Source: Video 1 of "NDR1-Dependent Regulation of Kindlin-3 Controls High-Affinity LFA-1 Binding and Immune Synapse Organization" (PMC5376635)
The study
The authors place mouse T cells on glass-supported lipid bilayers carrying the adhesion ligand ICAM-1 and peptide-MHC, follow single ICAM-1 molecules, and test how signalling inside the T cell affects binding of its integrin LFA-1 to ICAM-1.

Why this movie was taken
It is the cell-free reference for the single-molecule method. No T cells are present. Mouse ICAM-1 with a GPI anchor, labelled with the photoresistant dye ATTO-647N and diluted for single-molecule imaging, is incorporated in the bilayer and filmed by TIRF microscopy. There is one greyscale panel; bright signal is labelled ICAM-1. Raw images were taken every 33 ms and thinned to one every 66 ms; only the first part of the recording is shown, replayed at 30 frames/s. The printed clock runs from 00:00 to 00:32, apparently minutes:seconds. Stated field 9.3 × 9.3 µm; no scale bar. The file repeats frames, so about half of them are distinct.

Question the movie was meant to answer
How do individual labelled ICAM-1 molecules behave in the bilayer when no cell is there, in position, movement and brightness over time?

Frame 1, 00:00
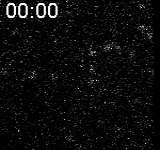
The system is a purified adhesion ligand in an artificial membrane: mouse ICAM-1 held by a GPI lipid anchor in the upper leaflet of a bilayer resting on glass. The anchor does not cross the membrane, and with no T cell there is no LFA-1 to bind ICAM-1 and no cytoskeleton to pull on it. From other supported bilayers, such proteins are expected to wander randomly at roughly a square micrometre per second, slowed mainly by lipid drag, unless a bilayer defect or the glass traps them. A T cell's LFA-1 would hold ICAM-1 nearly still while bound, so this cell-free film tests how freely it moves, and how long its dye lasts, without that binding.

At the start, sparse ICAM-1 appears as perhaps a dozen faint, ragged patches, each about half a micrometre wide, unevenly scattered; the isolated one-pixel specks are mostly detector noise. No patch is a compact, bright spot, as a stationary molecule should give. The spread probably reflects ICAM-1 moving during the exposure, since free diffusion would carry it a few tenths of a micrometre in 33 ms, although weak signal also breaks up spots. The longest patch, near a micrometre, may be two neighbouring molecules. One frame cannot establish mobility, or whether each patch is a single ICAM-1.

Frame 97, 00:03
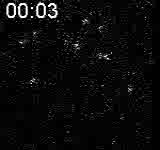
ICAM-1 is rearranging across the bilayer as expected for a freely diffusing lipid-anchored protein. Within about half a second the pattern of molecules is largely replaced, and no spot holds one position through the three seconds. A patch left of centre seems to sit almost where one sat at the start, but that site is not steadily occupied in between, so a returning or different ICAM-1 explains it better than trapping.

One dim spot is an exception: close to the lower edge, just left of the midline, it keeps within about 0.1 µm in most images of the last second. Free ICAM-1 would wander far more, so the glass or a defect may be holding a molecule there, although its signal is weak.

At about 1 µm² per second, a typical molecule would travel roughly 1.5 µm in half a second, comparable to the spacing between neighbours. Individual identities therefore cannot be followed at such intervals, and drift or directed flow cannot be strictly excluded.

About eight to ten spots are now evident, several brighter and more compact than at the start. The count and brightness rise and fall without a trend, probably through molecules crossing the field edge and weak signal, so dye bleaching cannot yet be judged.

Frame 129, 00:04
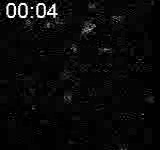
Most ICAM-1 keeps exchanging positions over this second, still consistent with a lipid-anchored protein diffusing freely. Two of the current patches lie within about 0.3 µm of earlier ones, but neither site stayed occupied in between, so free ICAM-1 passed through or was replaced there.

The dim spot close to the lower edge behaves differently. It reappears within about 0.1 µm of the same place in most images of this second, as it did late in the previous interval. A molecule briefly attached to the glass or caught at a bilayer defect would look like this, since no LFA-1 is present to hold it.

The brightest patch is now nearly a micrometre wide, and moments earlier separate weaker patches lay on either side of it. Two molecules probably wandered within the resolution limit and overlapped; one molecule blurred by fast motion is the alternative. Neither reading requires ICAM-1 to self-associate, and one frame cannot show binding.

Most spots look fainter and softer than at 00:03, but their brightness flickered throughout the interval, and compression reshapes weak signal, so this is not evidence of bleaching. With roughly half a dozen clear spots remaining, the labelled pool shows no convincing loss.

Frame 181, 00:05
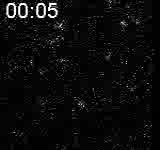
ICAM-1 goes on redistributing through the bilayer, and the wide bright patch at 00:04 did not last. Within about 0.13 s it gives way to two separate spots some 0.8 µm apart, and soon afterward its site is empty. That favours a chance overlap of two independently diffusing molecules over a lasting cluster. The dim, nearly fixed spot close to the lower edge persists until about 00:04.7, some two seconds in all, and then is lost; it either escaped or its dye went dark.

One area, in the upper left below the clock, holds ICAM-1 signal repeatedly over the last second or so, within about half a micrometre. Its shape and centre keep shifting, so a molecule fixed to the glass or a defect fits poorly. Successive visitors, or one molecule that happened to wander little, are more likely; random walks produce such lingering without any binding partner.

About eight patches are now distinct. The bright one just below centre probably arrived by diffusion, since a similarly bright spot lies about 1.2 µm to its left 0.13 s earlier and midway in the image between. The labelled pool therefore shows no sustained loss to bleaching, although the extra fine grain partly reflects compression, so it does not indicate more ICAM-1.

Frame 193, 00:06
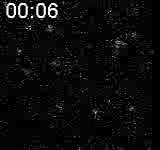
One ICAM-1 can now be followed tentatively, and it behaves like a lipid-anchored protein diffusing freely. The bright molecule just below centre appears to give a spot near its last position in each successive image. It wanders up and back before ending about 0.9 µm away after roughly 0.4 s. Its steps, mostly 0.2-0.7 µm, zigzag rather than share a heading. They imply very roughly 0.8 µm² per second. That is probably an underestimate for ICAM-1 as a whole, because a track built by joining nearest spots favours slow movers and small steps, and dim, ragged images leave room for an identity swap.

The upper-left area where ICAM-1 lingered empties partway through and is occupied again at the end, which further weakens trapping there. In the upper right, signal stays within about 0.3 µm for the last three images, about 0.13 s. That is short enough for chance small steps, so it is not evidence of immobilisation.

About ten patches remain, including several bright ones, with no sign of cumulative dye loss.

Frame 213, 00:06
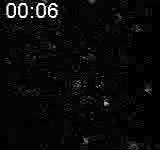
Individual ICAM-1 molecules keep wandering independently, and two neighbours now argue against shared flow. Left of centre, one probable molecule shuttles back and forth in steps of about 0.2-0.7 µm for roughly 0.4 s, then leaves. Such steps fit diffusion near 1 µm² per second. Below it, another appears to step the opposite way while the first backtracks, which stage drift or uniform bilayer flow would not produce. Both tracks assume identities were not swapped between images.

The upper-right ICAM-1 that had held its place moves on at once: it probably steps about 0.6 µm in the next image and then works its way up and left by well over a micrometre. Its earlier stillness was therefore a brief run of small steps.

Close to the lower edge, right of the midline, another ICAM-1 now stays within about 0.1 µm through the last six images, roughly 0.3 s. That is slower than its neighbours and may be the start of a brief attachment.

The molecule followed earlier below centre cannot be traced further because the lower half dims almost completely, then shows spots again. That recovery rules against lasting dye loss; weak signal and compression probably hid the molecules. A compact, bright ICAM-1 right of centre ends the interval, having apparently moved about 0.8 µm in the last step.

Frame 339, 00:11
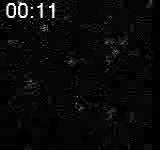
Most ICAM-1 in the field has been thoroughly reshuffled over these five seconds, as expected for lipid-anchored molecules diffusing freely, but two spots stay put for much longer than free diffusion allows. Close to the lower edge, the molecule that had begun to hold its place remains within about 0.15 µm until about 00:08.7, roughly two seconds in all. Near the left edge, another spot then lingers within about 0.25 µm for about 1.5 s, until about 00:10.3. With no LFA-1 present, weak sticking to the glass or to a bilayer defect is the likeliest cause. Both sites then empty, so any attachment was reversible or the dye bleached; the film cannot say which.

The compact molecule right of centre shows the usual behaviour and is gone from its site within about a second. At roughly 1 µm² per second, ICAM-1 can cross half the field in about five seconds, so many of the molecules now present have probably arrived from outside.

That exchange qualifies the earlier bleaching arguments: a steady count cannot by itself show that each dye survives, because fresh ICAM-1 can replace bleached molecules. About seven patches remain, dimmer than the brightest at 00:06 but within the ongoing flicker.

In the upper right, several patches lie within about 2 µm of one another, probably by chance crowding; clustering would require them to persist together.

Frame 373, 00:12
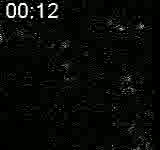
ICAM-1 is still mixing freely over this second, and the upper-right group seen at 00:11 has dispersed. Within about 0.2 s that area holds mainly one distinct spot, so its crowding was chance overlap rather than a stable ICAM-1 cluster. The two compact, bright spots now higher up, about 1.1 µm apart, are probably new visitors.

Left of centre, one probable molecule jumps about 1 µm, then stays within roughly 0.4 µm for three images spanning about 0.4 s. At 1 µm² per second, each of those steps would typically be 0.8-0.9 µm, so this is a slow run. It could be chance or a brief hindrance, but it ends: the site is empty now, with two patches flanking it. The track branches there, so which one, if either, is the same ICAM-1 cannot be told.

A spot cut by the left edge shows labelled ICAM-1 at the boundary, consistent with exchange. Around nine patches remain, leaving no visible net loss.

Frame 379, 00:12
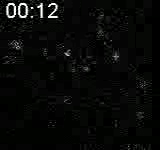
ICAM-1 molecules keep taking independent random steps, and three tentative tracks now run together over this fraction of a second. Of the two compact upper-right molecules, one probably wanders about 1.2 µm toward the centre, while the other keeps within roughly 0.3 µm for three images and then is gone. They separate from 1.1 to over 2 µm, so they were not held together. Near the centre, another ICAM-1 seems to step rightward as one right of centre heads up and left, which again argues against uniform flow.

Their steps, about 0.3-1.2 µm, imply roughly 2 µm² per second if images are 66 ms apart. That is somewhat above earlier estimates, but three short tracks with ragged positions and possible identity swaps cannot establish a faster rate.

The vanished molecule may have jumped, dimmed or bleached; its loss cannot distinguish these. The bright compact spot left of centre has no secure predecessor. About eight patches remain, without clear net loss.

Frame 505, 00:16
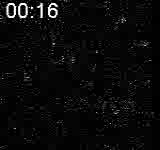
ICAM-1 keeps redistributing across the bilayer over these four seconds, and its sites are vacated within a second or so. Two bright molecules above and near the centre late in the interval, about 2 µm apart, have both left those places roughly 0.7 s later. Free diffusion near 1 µm² per second would carry each about 1.7 µm in that time, so their successors cannot be identified.

One site right of and above centre deserves caution. ICAM-1 occupies it at 00:12 and again at about 00:14 and 00:15, within roughly 0.3 µm, but it is empty in between and afterward. Separate visits explain this better than stable trapping, although a weak site that briefly slows ICAM-1 is not excluded.

ICAM-1 now appears as weaker, fragmented patches. Similar fragmentation near 00:13 was followed by clear spots, so this is not convincing bleaching. The diffuse lower-right area, about 2 µm wide, is probably compression around several dim molecules, not a cluster.

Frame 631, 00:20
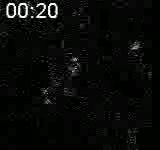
ICAM-1 keeps spreading and mixing through the bilayer. The diffuse lower-right group dissolves within about 0.7 s, leaving only one distinct spot nearby, which supports the reading that it was not a cluster. The molecules seen at 00:17 and 00:18 likewise leave their sites within about 0.7 s.

Two places look slower. In the upper right, ICAM-1 appears at about 00:19, lies within roughly 0.2 µm of the same place 0.7 s later, then sits about 0.8 µm away now. Signal hops between spots up to 0.8 µm apart in the meantime, so this may be one hindered molecule or two neighbours, and it argues against firm attachment. Just above centre, ICAM-1 signal has stayed within about half a micrometre in nearly every image of the last 0.4 s. That is still short enough for a chance run of small steps or for successive visitors.

ICAM-1 signal dims late in 00:18 to about five or six weak patches, yet about ten are visible at 00:19. Bleaching is irreversible on this scale, so weak signal and compression probably hid some molecules. The roughly five clear patches now are few, but still within that flicker.

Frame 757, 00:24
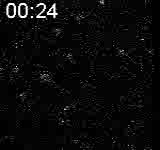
Most ICAM-1 continues to redistribute, but two molecules or sites are now clearly slower than free diffusion predicts. At lower left, one bright, compact ICAM-1 stays within about 0.15 µm in every image from about 00:20.9 to 00:21.8, then leaves or bleaches within a few images. At the 1-2 µm² per second suggested by the other tracks it would have travelled about 2 µm or more, so it was almost certainly held, probably by the glass or a defect, as no LFA-1 is present.

Just above centre, ICAM-1 signal lies within about 0.6 µm of one point in some four-fifths of images from 00:20 until about 00:24. It keeps shifting by 0.2-0.3 µm, so the molecule or molecules are not rigidly stuck. A small patch of bilayer that slows ICAM-1, or repeated capture of passing molecules, fits better than free diffusion, under which so long an occupation of one small area is rare. The site is mostly empty over the last second.

The slow upper-right molecule of 00:20 moves on, which supports a brief slow run over attachment. A crowd above centre at about 00:22 likewise disperses within about 0.7 s, apart from the signal that lingers there.

About a dozen patches are present, up from five and similar to the start, although extra grain inflates the count. ICAM-1 arriving from outside can mask bleaching, but the field is not being depleted.

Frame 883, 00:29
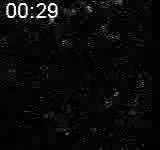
ICAM-1 returns repeatedly to the slow area just above centre before clearing it. Signal stays within about 0.5 µm there for nearly all of the second from about 00:25, the area empties for a few images, and signal lies there again, a little more loosely, from about 00:26.4 to 00:27.5. After that it is mostly empty. Such bouts, with gaps and small shifts, suggest a weak trap that captures passing ICAM-1 for about a second and lets it go, although at this density some bouts could be chance visits.

Below and left of centre, ICAM-1 signal lingers within about half a micrometre for some 1.2 s from 00:27 into 00:28, then is gone. It shifts by a few tenths of a micrometre throughout, so a slow run or successive visitors fit better than firm attachment.

Elsewhere ICAM-1 mixes as before. Four molecules crowd above and around the centre late in 00:27, within roughly 2.5 µm, yet that area is almost empty about 0.7 s later, as independent diffusion would produce. Two close pairs now on the right, each about 0.8-0.9 µm apart, could be chance neighbours; one image cannot show association.

About nine patches remain, and signal dimmed and recovered in between. Nearly 30 s in, labelled ICAM-1 is not clearly depleted, though exchange with the surrounding bilayer can still hide bleaching.

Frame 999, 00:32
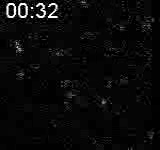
ICAM-1 ends the film as it began, as scattered lipid-anchored molecules that mostly wander independently, and neither close pair from 00:29 stays together. Within about 0.7 s the upper pair's site empties, and the lower one leaves a single spot about 0.3 µm from one member, so both were probably chance neighbours.

Close to the lower edge, ICAM-1 signal lingers from about 00:29 to 00:31, but it creeps by roughly half a micrometre, so it is a slow run or a succession of visitors, not a fixed molecule. Below and right of centre, ICAM-1 lies within 0.6-0.8 µm of its preceding position at four successive 0.7 s intervals from 00:31; chance replacement at this density is common enough that this need not mean slowing.

About ten to twelve patches remain, one of the brightest at upper left, after dimming at 00:30. Over 32 s the visible population is not depleted, though exchange still prevents measuring each dye's lifetime. With no LFA-1 present, the film shows a predominantly mobile ICAM-1 baseline that includes rare holds of about one to two seconds. Immobility beneath a T cell would stand out when it is frequent or lasts longer than these holds.

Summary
ICAM-1 here is a purified adhesion ligand, tied by a GPI lipid anchor to the upper leaflet of a glass-supported bilayer. With no T cell, no LFA-1 binds it and no cytoskeleton pulls on it, so lipid drag and any contact with glass or defects should govern its motion. ICAM-1 starts as about a dozen faint, ragged patches (00:00), and the pattern is largely replaced within a few tenths of a second. Around 00:05-00:06 and 00:12, tentative tracks zigzag in steps of roughly 0.2-1.2 µm and neighbours move in opposite directions. Across the whole film the pattern spreads as free diffusion would, at about 2 µm² per second, with no resolvable shared flow. Crowded groups at 00:11 and 00:16 disperse within a second. A few spots are exceptions. They stay almost fixed near the lower edge (about 00:02-00:04 and 00:06-00:08), near the left edge (00:08-00:10) and at lower left (about 00:21), each for roughly 1-2 s. Just above centre, ICAM-1 signal lingers from about 00:20 to 00:24 and returns until about 00:27. About five to twelve patches are visible in most images, without decline to 00:32.

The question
Largely answered for movement, less so for brightness. Without a cell, ICAM-1 is scattered and predominantly mobile, and no spot stays through the film. The rate of about 2 µm² per second assumes images 66 ms apart, as the clock implies; if they are really twice as far apart, it halves to the roughly 1 µm² per second reported for another GPI-anchored protein in supported bilayers (PMC5031801). Rare holds of one to two seconds make up roughly a few per cent of the visible ICAM-1. In the paper's film of a T cell on such a bilayer, by contrast, many spots persist in place for seconds. Brightness is answered least well. Spots flicker, and dimming at 00:18 and 00:30 reverses, so those episodes are not permanent dye loss; weak signal and compression probably contribute. The population is not depleted by 00:32, but exchange with the surrounding bilayer prevents measuring each dye's lifetime, and single-step bleaching is not resolved.

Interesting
First, some ICAM-1 is briefly held without any LFA-1. The lower-left spot near 00:21 and the lower-edge spot at 00:06-00:08 move less than about 0.15 µm for one to two seconds, which free diffusion would rarely produce. Glass contact or a bilayer defect is the likeliest cause. Confidence is high that they were slow, low for the cause. Such holds set a background for scoring LFA-1 binding, so their lifetimes should be measured in uncompressed, cell-free data and compared with those beneath T cells.

Second, the area just above centre is occupied in bouts from 00:20 to 00:27, with small shifts and gaps. A weak trap that catches passing molecules fits, though chance visits could contribute. Confidence is moderate. Mapping step sizes by location and tracking a fluorescent lipid at the same site would test it.

Third, close neighbours repeatedly separated, as after the wide patch at 00:04 and the pairs at 00:29. This suggests chance encounters, with no lasting ICAM-1 self-association. Confidence is moderate for stable clusters but low for brief dimers. Two-colour co-tracking across several ICAM-1 densities would test it.

